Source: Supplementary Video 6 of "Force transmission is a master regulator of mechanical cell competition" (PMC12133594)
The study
The authors mix epithelial cell types that differ in cell-cell adhesion, follow which type is lost from the layer, and measure the mechanical forces within and between the two populations. Here, MDCK wild-type (WT) dog kidney cells are mixed with MDCK cells lacking the adhesion protein E-cadherin (E-cad KO).

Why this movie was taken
It is one of two laser ablation movies used to check stress measurements made by another method; this one cuts in an E-cad KO cluster, the companion in a WT cluster. Single greyscale panel, spinning-disc fluorescence: WT cells express CAAX-GFP (membrane label) and E-cad KO cells express LifeAct-EGFP (actin label); both populations are labelled in the frames. A UV laser is focused for 1 s to make a hole a few cells wide. The magenta line shows the ablation area. One frame every 5 s; printed clock in seconds (the first frame reads 10 sec, probably a cropped -10, before ablation; the last reads 90 sec). Scale bar 50 µm.

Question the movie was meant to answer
How, if at all, do the edges of the ablated region move after the cut, and what does this indicate about the mechanical state of the E-cad KO cluster?

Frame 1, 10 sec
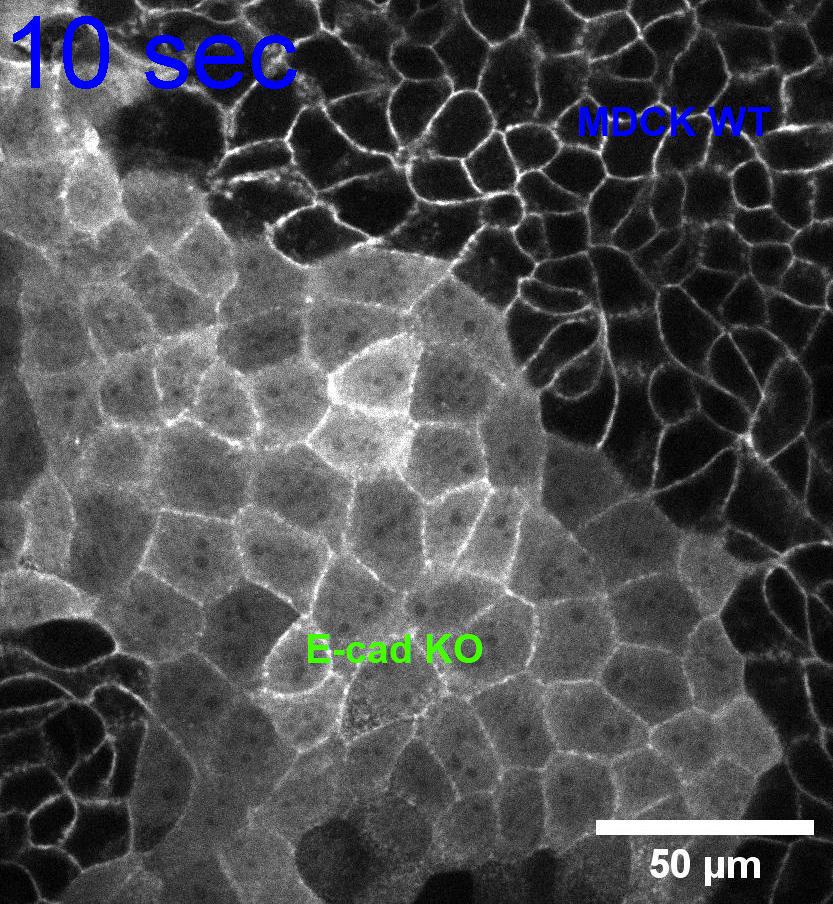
The E-cad KO cells and their WT neighbours form one confluent epithelium that is still intact, with no hole in the cluster, so this is the mechanical baseline before the cut. In WT cells, CAAX-GFP marks the plasma membrane and leaves the interior dark. In KO cells, LifeAct labels actin along cell borders over a diffuse cytoplasmic pool, and cell-to-cell brightness probably reflects reporter expression more than contractility.

The KO cells remain packed as polygons without visible gaps. Losing E-cadherin has therefore not dispersed them; other work on MDCK cells suggests that cadherin-6 and tight junctions can maintain contacts. Many KO cells look broader (roughly 20 µm across) than nearby WT cells, some of which are narrow or curved near the interface. That could mean KO cells are spread and WT cells crowded, but shape in one optical plane cannot establish stress.

In an epithelium, actomyosin pulls on junctions and on the substrate, while crowding or neighbours' pushing can put cells under compression. Cutting a few cells removes the local load they carry. Net tension should make the surrounding edges recoil outward within seconds, compression should drive them inward, and little movement would suggest low net stress. Active wound closure usually takes minutes, so the earliest motion is most informative.

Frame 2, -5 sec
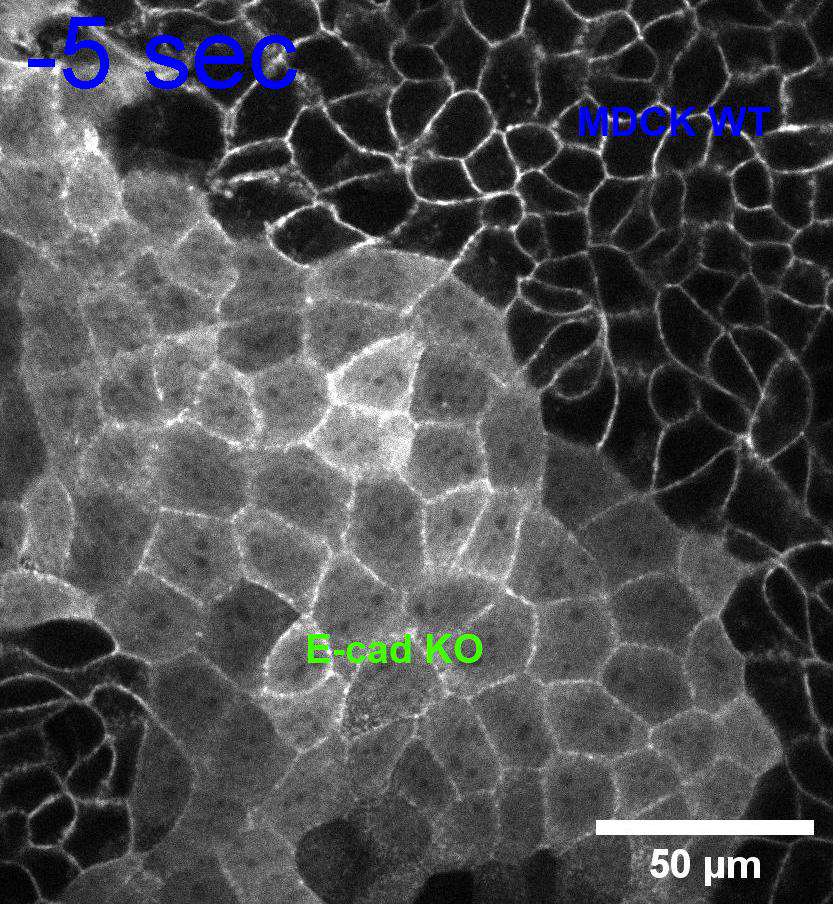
The E-cad KO cluster is still intact and close to mechanical balance: over these 5 s, its cells keep the same neighbours, and their vertices and the WT interface hold position, with no gap opening. The clock now reads -5 sec, which confirms that the first frame was a cropped -10 sec, so both frames precede the cut.

Stillness does not mean the cells are unstressed. A layer under strong tension or compression can look equally quiet when forces at junctions, in the cell cortex and at the substrate cancel. Cortical actin turns over within tens of seconds to minutes in other epithelia, so little reshaping is expected in 5 s. Slight changes in LifeAct texture along some KO borders are within frame-to-frame noise or a small focus shift and do not show contraction.

This stable baseline means that a rapid, coordinated displacement around the hole after ablation could be attributed to the cut rather than to ongoing drift or migration.

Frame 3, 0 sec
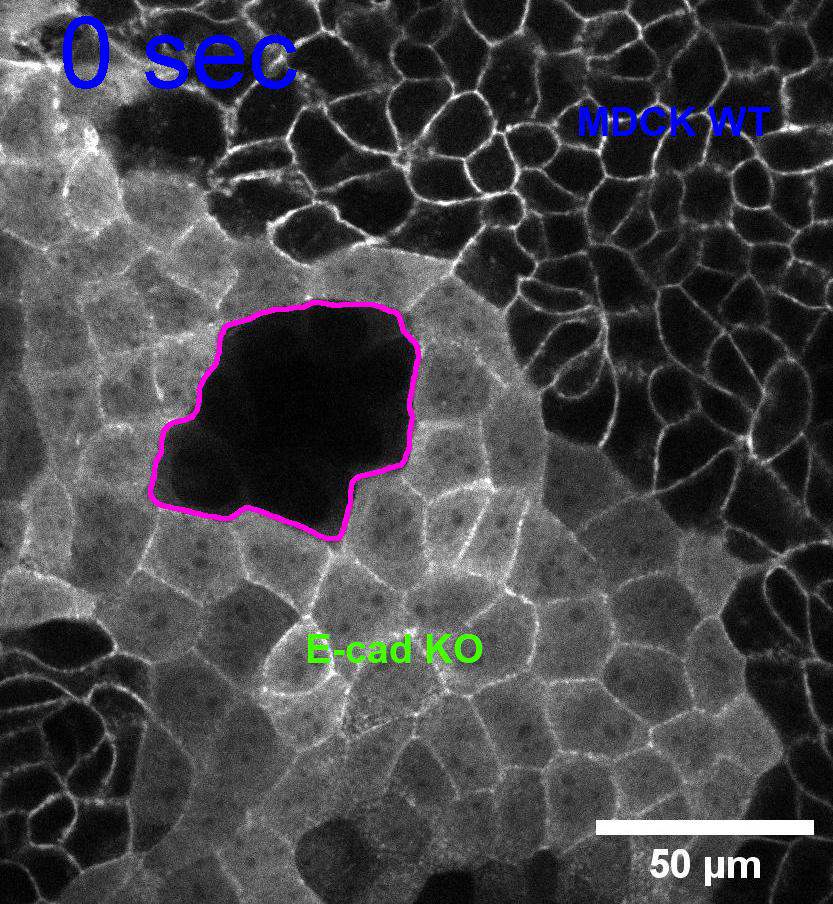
The laser has destroyed a patch of about eight E-cad KO cells, roughly 55–60 µm across, removing whatever push or pull those cells exerted on their neighbours. LifeAct fluorescence has disappeared from their cytoplasm and cortex, while the outlined dark area largely follows former cell borders. Loss from whole cells probably reflects membrane rupture and escape of the soluble reporter, with some bleaching. Faint rounded outlines inside suggest that cell remnants still sit on the substrate, so the dark area is not necessarily an empty hole yet.

The surviving KO cells stay joined and keep their LifeAct signal, with no tear spreading through the cluster. Their edges still lie at the outline, but the tissue within about 20 µm has already shifted outward by 0.1–0.3 µm in most directions, whereas it moved by less than 0.1 µm before the cut. The shift shrinks with distance from the wound, as expected when a small pulling load is lost. It is far too small to count as a large recoil, and one frame after a laser pulse is weak evidence on its own, but its direction is away from the wound. The outline now serves as the starting reference.

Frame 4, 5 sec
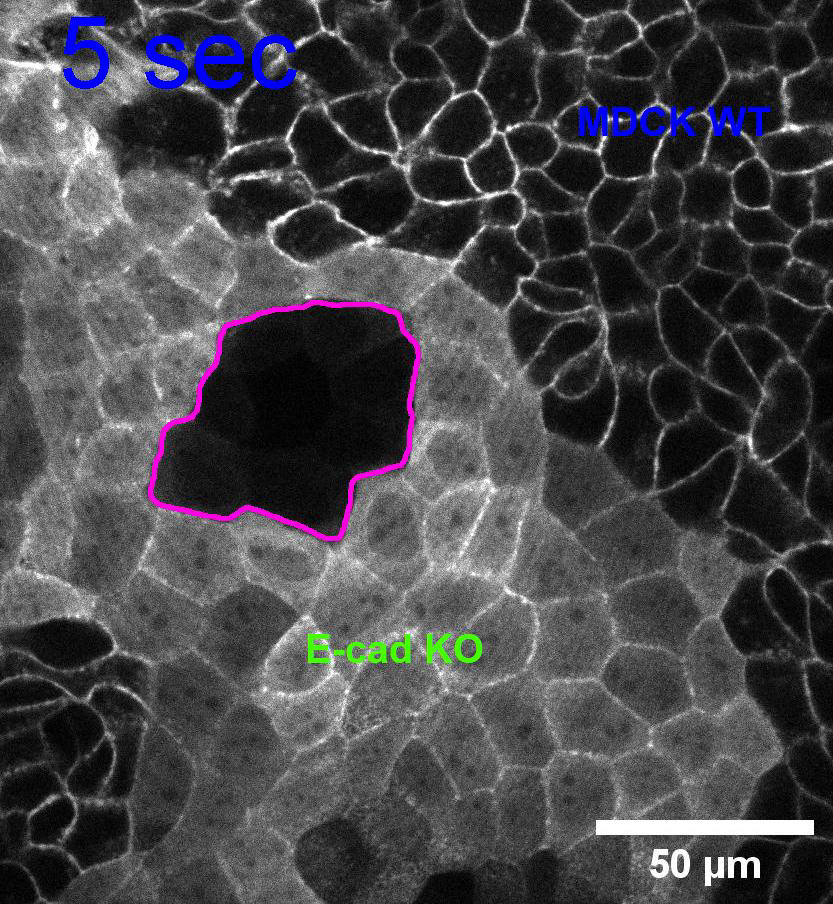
The E-cad KO edge has barely moved since the cut: cells still abut the outline and the tissue around the wound shifts by only about 0.1 µm more in these 5 s. The small outward step seen at the cut is therefore held but hardly extended, apart from the nearest WT border, which has now moved outward by about 0.4 µm in all. This early window gives little sign of the fast recoil expected from a strongly tensile cluster, and none of an inward surge. Substrate adhesion and the remnants, still visible as faint polygonal ghosts, could slow motion in either direction.

The survivors are responding, though. In a few neighbouring cells along one side of the wound, around its lowest tip and inner corner, LifeAct becomes brighter around the nucleus, leaving it as a darker oval, while some of their borders dim. This swap probably reflects a calcium-triggered actin reset: in MDCK cells under shear flow, and in other cell types after laser ablation, calcium makes the formin INF2 build perinuclear actin within seconds while cortical actin is lost (PMC5140269). Calcium is not imaged here. A focus change is unlikely, because sharpness elsewhere is unchanged and only these cells respond. No contractile actin ring is visible at the margin.

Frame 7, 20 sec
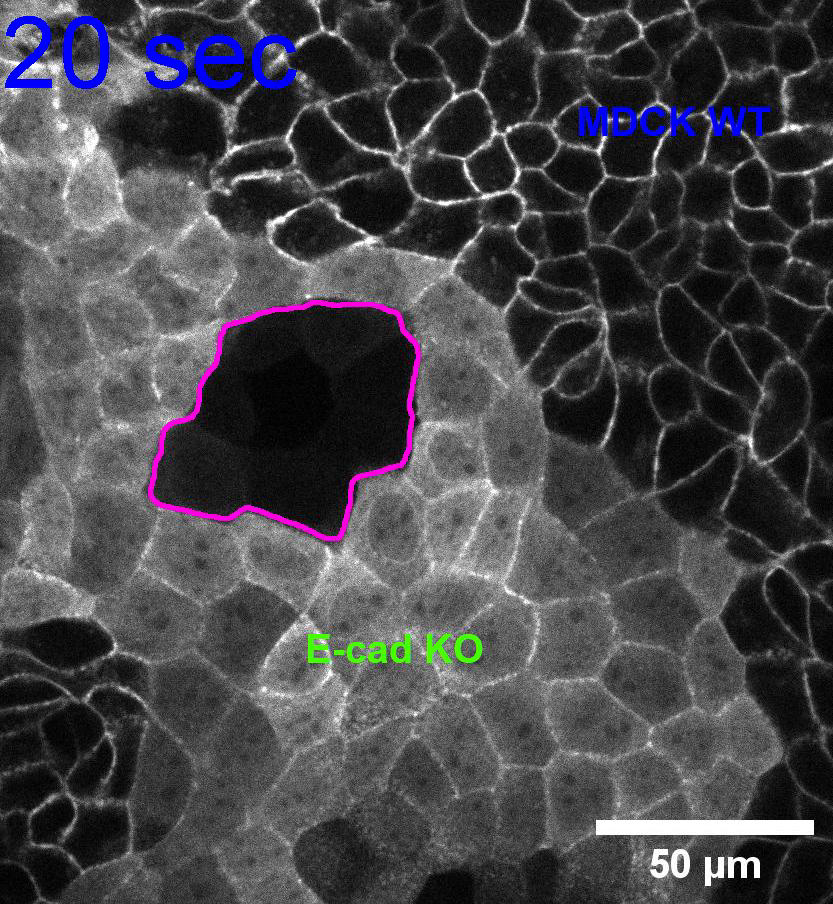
The E-cad KO cells around the wound have relaxed outward very slightly 20 s after the cut. A narrow dark gap, up to about 1.4 µm, has opened beyond the outline where a small survivor on the wound's flank meets its neighbour, and thinner gaps line the inner corner. On the other flank, only a thin KO strip separates the wound from the nearest WT cells, and there the strip and the WT border have together shifted outward by about half a micrometre, most of it in the first 10 s. Over a wound nearly 60 µm wide these movements are small, but they point away from the wound and nowhere clearly inward, so compression has little support so far. Adhesion to the substrate and the persistent polygonal remnants could damp motion in either direction.

The perinuclear LifeAct response persists. In the cell filling the inner corner it was strongest at about 10 s and still shows as a thin rim outlining the nucleus, as it does in the smaller cell beside it, while it is already fading in the cell below the wound. A response lasting many frames fits the proposed wound-triggered actin assembly, although calcium and INF2 remain inferred. No continuous actin cable or protrusion has appeared at the margin, so active closure is not yet evident.

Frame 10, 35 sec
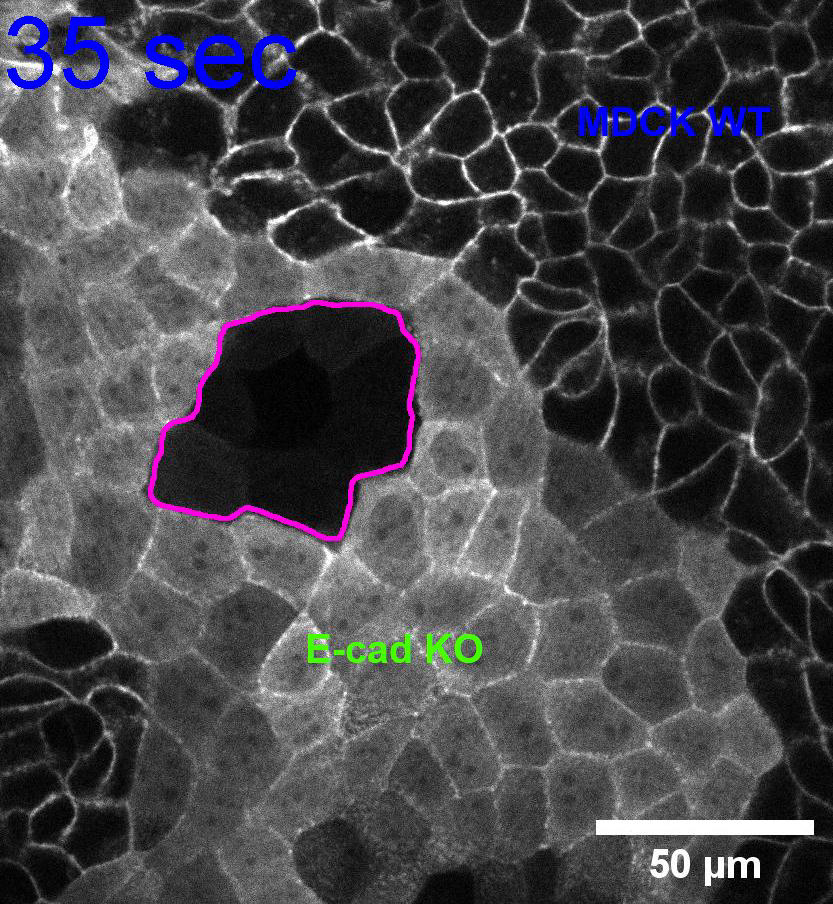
The E-cad KO margin keeps easing outward through 35 s, slowly and without any large release of stored tension. The narrow gap beyond the outline has roughly doubled in area since 20 s and now reaches nearly 2 µm where the small flank cell meets its neighbour, with thinner gaps along the inner corner. Most vertices one cell back move by only a few tenths of a micrometre. The relaxation is therefore small but not finished, which fits weak rather than strong net tension, or slow shrinkage of the injured cells' free edges. There is still no inward push, though residual dead-cell material and substrate adhesion could resist one.

The survivors' perinuclear actin response no longer behaves alike in all cells. In the cell below the wound the nucleus has blended back into the cytoplasm, while the inner-corner cell and its smaller neighbour keep clearly outlined nuclei. A rise and fall on this scale fits the proposed calcium–INF2 reset, in which actin depolymerises once calcium falls, though neither is imaged. LifeAct has meanwhile gathered at the vertex behind the wound's lowest tip, about a fifth brighter than just after the cut. That is a local focus of actin, with no cable or protrusion along the edge.

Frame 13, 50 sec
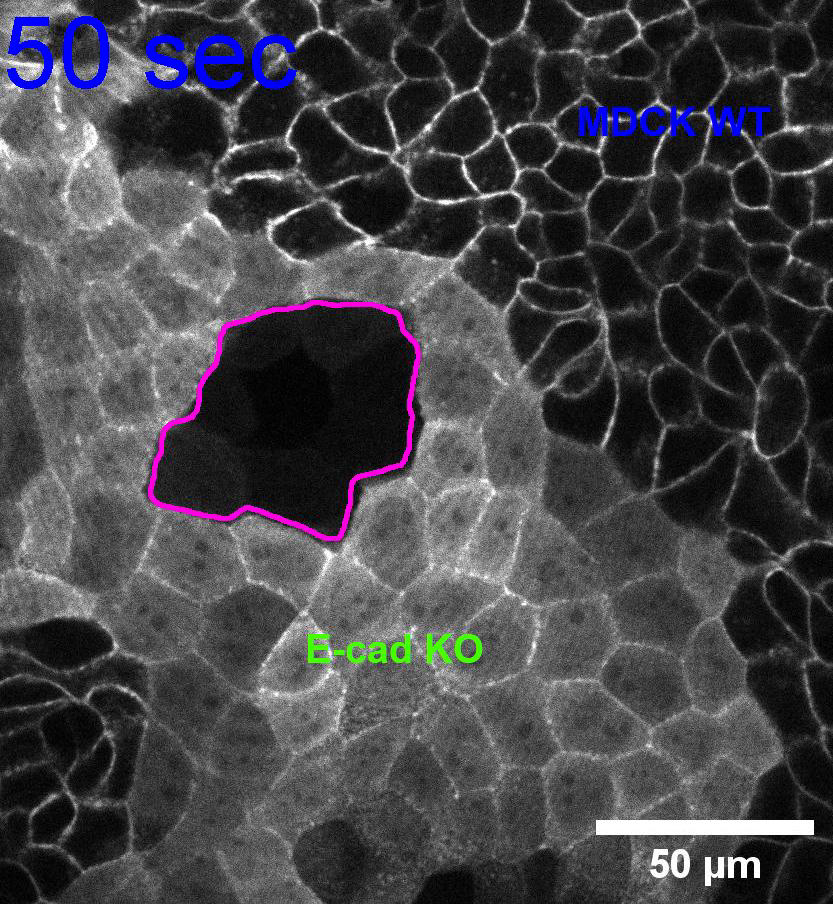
The E-cad KO cluster is still relaxing outward at a slow pace 50 s after the cut. The gap beyond the outline now reaches about 2.2 µm beside the small flank cell, and the free edge of the inner-corner cell has begun to pull back, by about 1 µm. On the opposite flank the thin KO strip and the nearest WT border continue to drift outward together, by roughly a micrometre since the cut. In tensile epithelia, recoil is usually fastest at first and then decays. Here only the WT-facing strip showed a small early step, while the inner-corner edge starts late, so that part looks more like shrinkage of an injured edge than elastic recoil. The small size argues against freely released strong tension, and the lack of inward movement gives no support for compression.

The perinuclear LifeAct response is only starting to weaken: the inner-corner cell's nucleus is slightly less distinct than at 35 s, and its smaller neighbour's is still clear. Some borders that dimmed after the cut are partly brighter again, perhaps as actin returns to the cortex. The margin still lacks a continuous actin cable or protrusions.

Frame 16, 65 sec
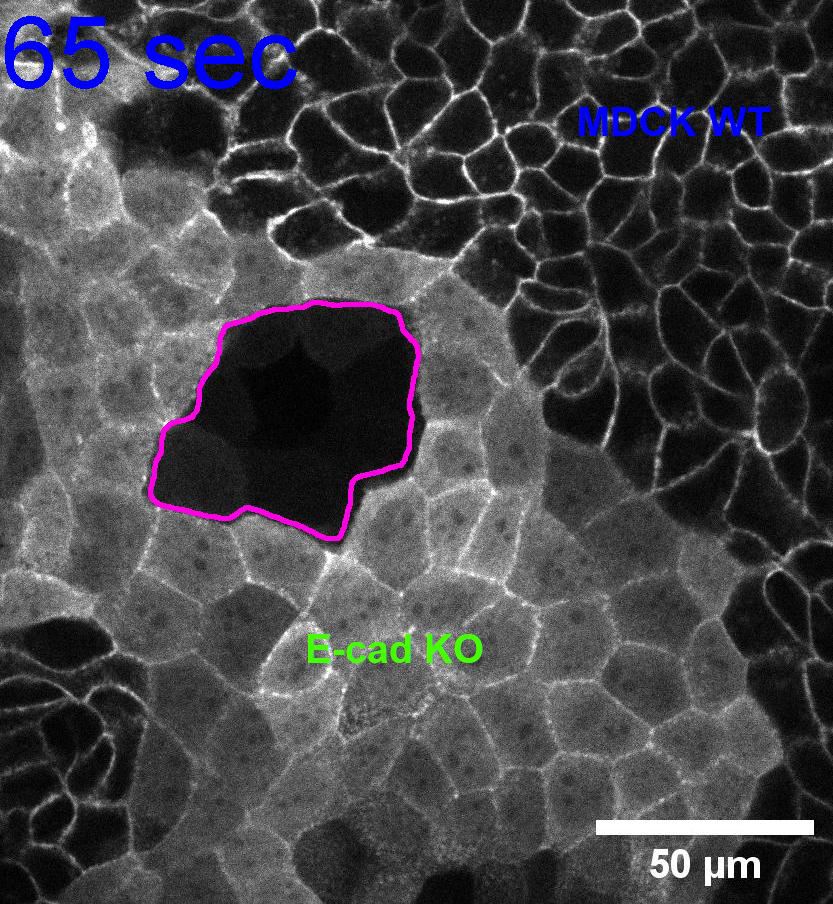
The E-cad KO margin is still retreating outward, mainly as a creep of a few free edges on one flank. The inner-corner cell has pulled its edge back by a further micrometre since 50 s, and the widest gap, there and beside its smaller neighbour, is now about 2.5–3 µm. The tissue 8–18 µm behind these edges does not follow and lies within about 0.2 µm of where it was just after the cut, so the retreat is largely a change in the edge cells themselves. That fits wounded cells drawing in their free edges. On the flank with the thin KO strip, the strip and the nearest WT border have instead moved outward together by about a micrometre, which fits weak residual tension. Neither behaviour shows released compression. Dead-cell remnants still occupy the hole and could be resisting inward motion.

The perinuclear LifeAct response is now fading in the inner-corner cell, whose nucleus stands out much less than at 50 s, while its smaller neighbour's is still distinguishable. No continuous actin cable or protrusion marks the margin, so active closure has not visibly begun.

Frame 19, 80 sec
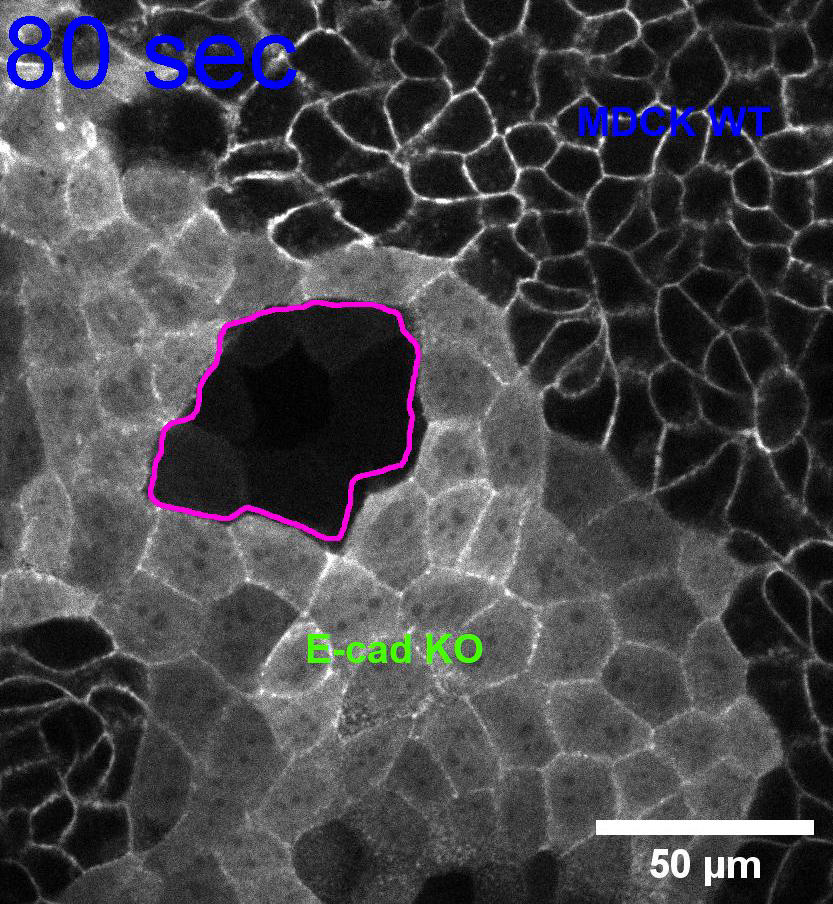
The E-cad KO cells at the inner corner of the wound are still easing back, while most of the margin stays close to the outline. Over these 15 s the inner-corner cell's free edge retreats by about another micrometre and its smaller neighbour's by about half that, bringing the widest gap to a little over 3 µm. The edge at the wound's lowest tip has begun to back away as well. The far flank stays at the outline, and the nearest WT border, on the side where little gap has opened, holds the outward shift of about a micrometre it had already made.

The steady, one-sided retreat, with hardly any fast early phase, could be residual tension relaxing against substrate friction, or wounded cells rounding up and pulling in their edges. The second explains better why the tissue behind this edge does not move with it. The margin still shows no inward rebound from compression, although dead-cell remnants persist and could hinder one.

The perinuclear LifeAct response has nearly gone in the inner-corner cell, whose nucleus is now only slightly darker than its cytoplasm, but its smaller neighbour still has a recognisable nucleus. The margin still shows no continuous actin cable or protrusions, so active closure is not yet evident.

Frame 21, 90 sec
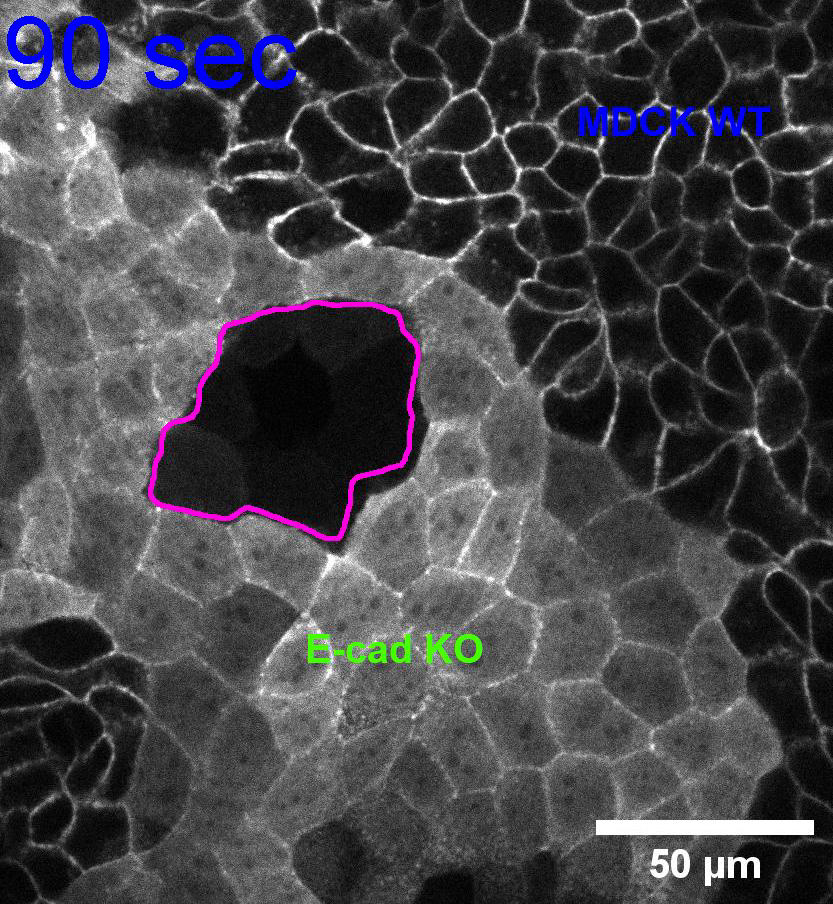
The E-cad KO cluster ends the movie with a slightly opened wound that is still widening: the gap at the inner corner grows by about another half micrometre in these last 10 s, to nearly 4 µm. Elsewhere the margin lies close to the outline, and the nearest WT border, together with the thin KO strip in front of it, rests about 1 µm outward of its position before the cut.

Across the movie, the only clear net movement of the KO edge is outward, which favours weak net tension over compression. Substrate friction and dead-cell remnants can slow or limit recoil, so this small displacement indicates direction better than stress magnitude. The evidence is of two kinds. The small shift of whole tissue at the cut and on the WT-facing side is the better sign of released tension. The larger gap lies at the cells that showed the perinuclear actin response, and the tissue behind them hardly moved, so retraction of wounded cells probably explains much of it.

The perinuclear LifeAct rim has gone from the inner-corner cell, consistent with a transient wound response, although its smaller neighbour still shows an outlined nucleus. LifeAct is brighter at the tip vertex and in the inner-corner cell's retracting margin than before the cut, but no continuous cable or protrusion marks active closure by 90 s.

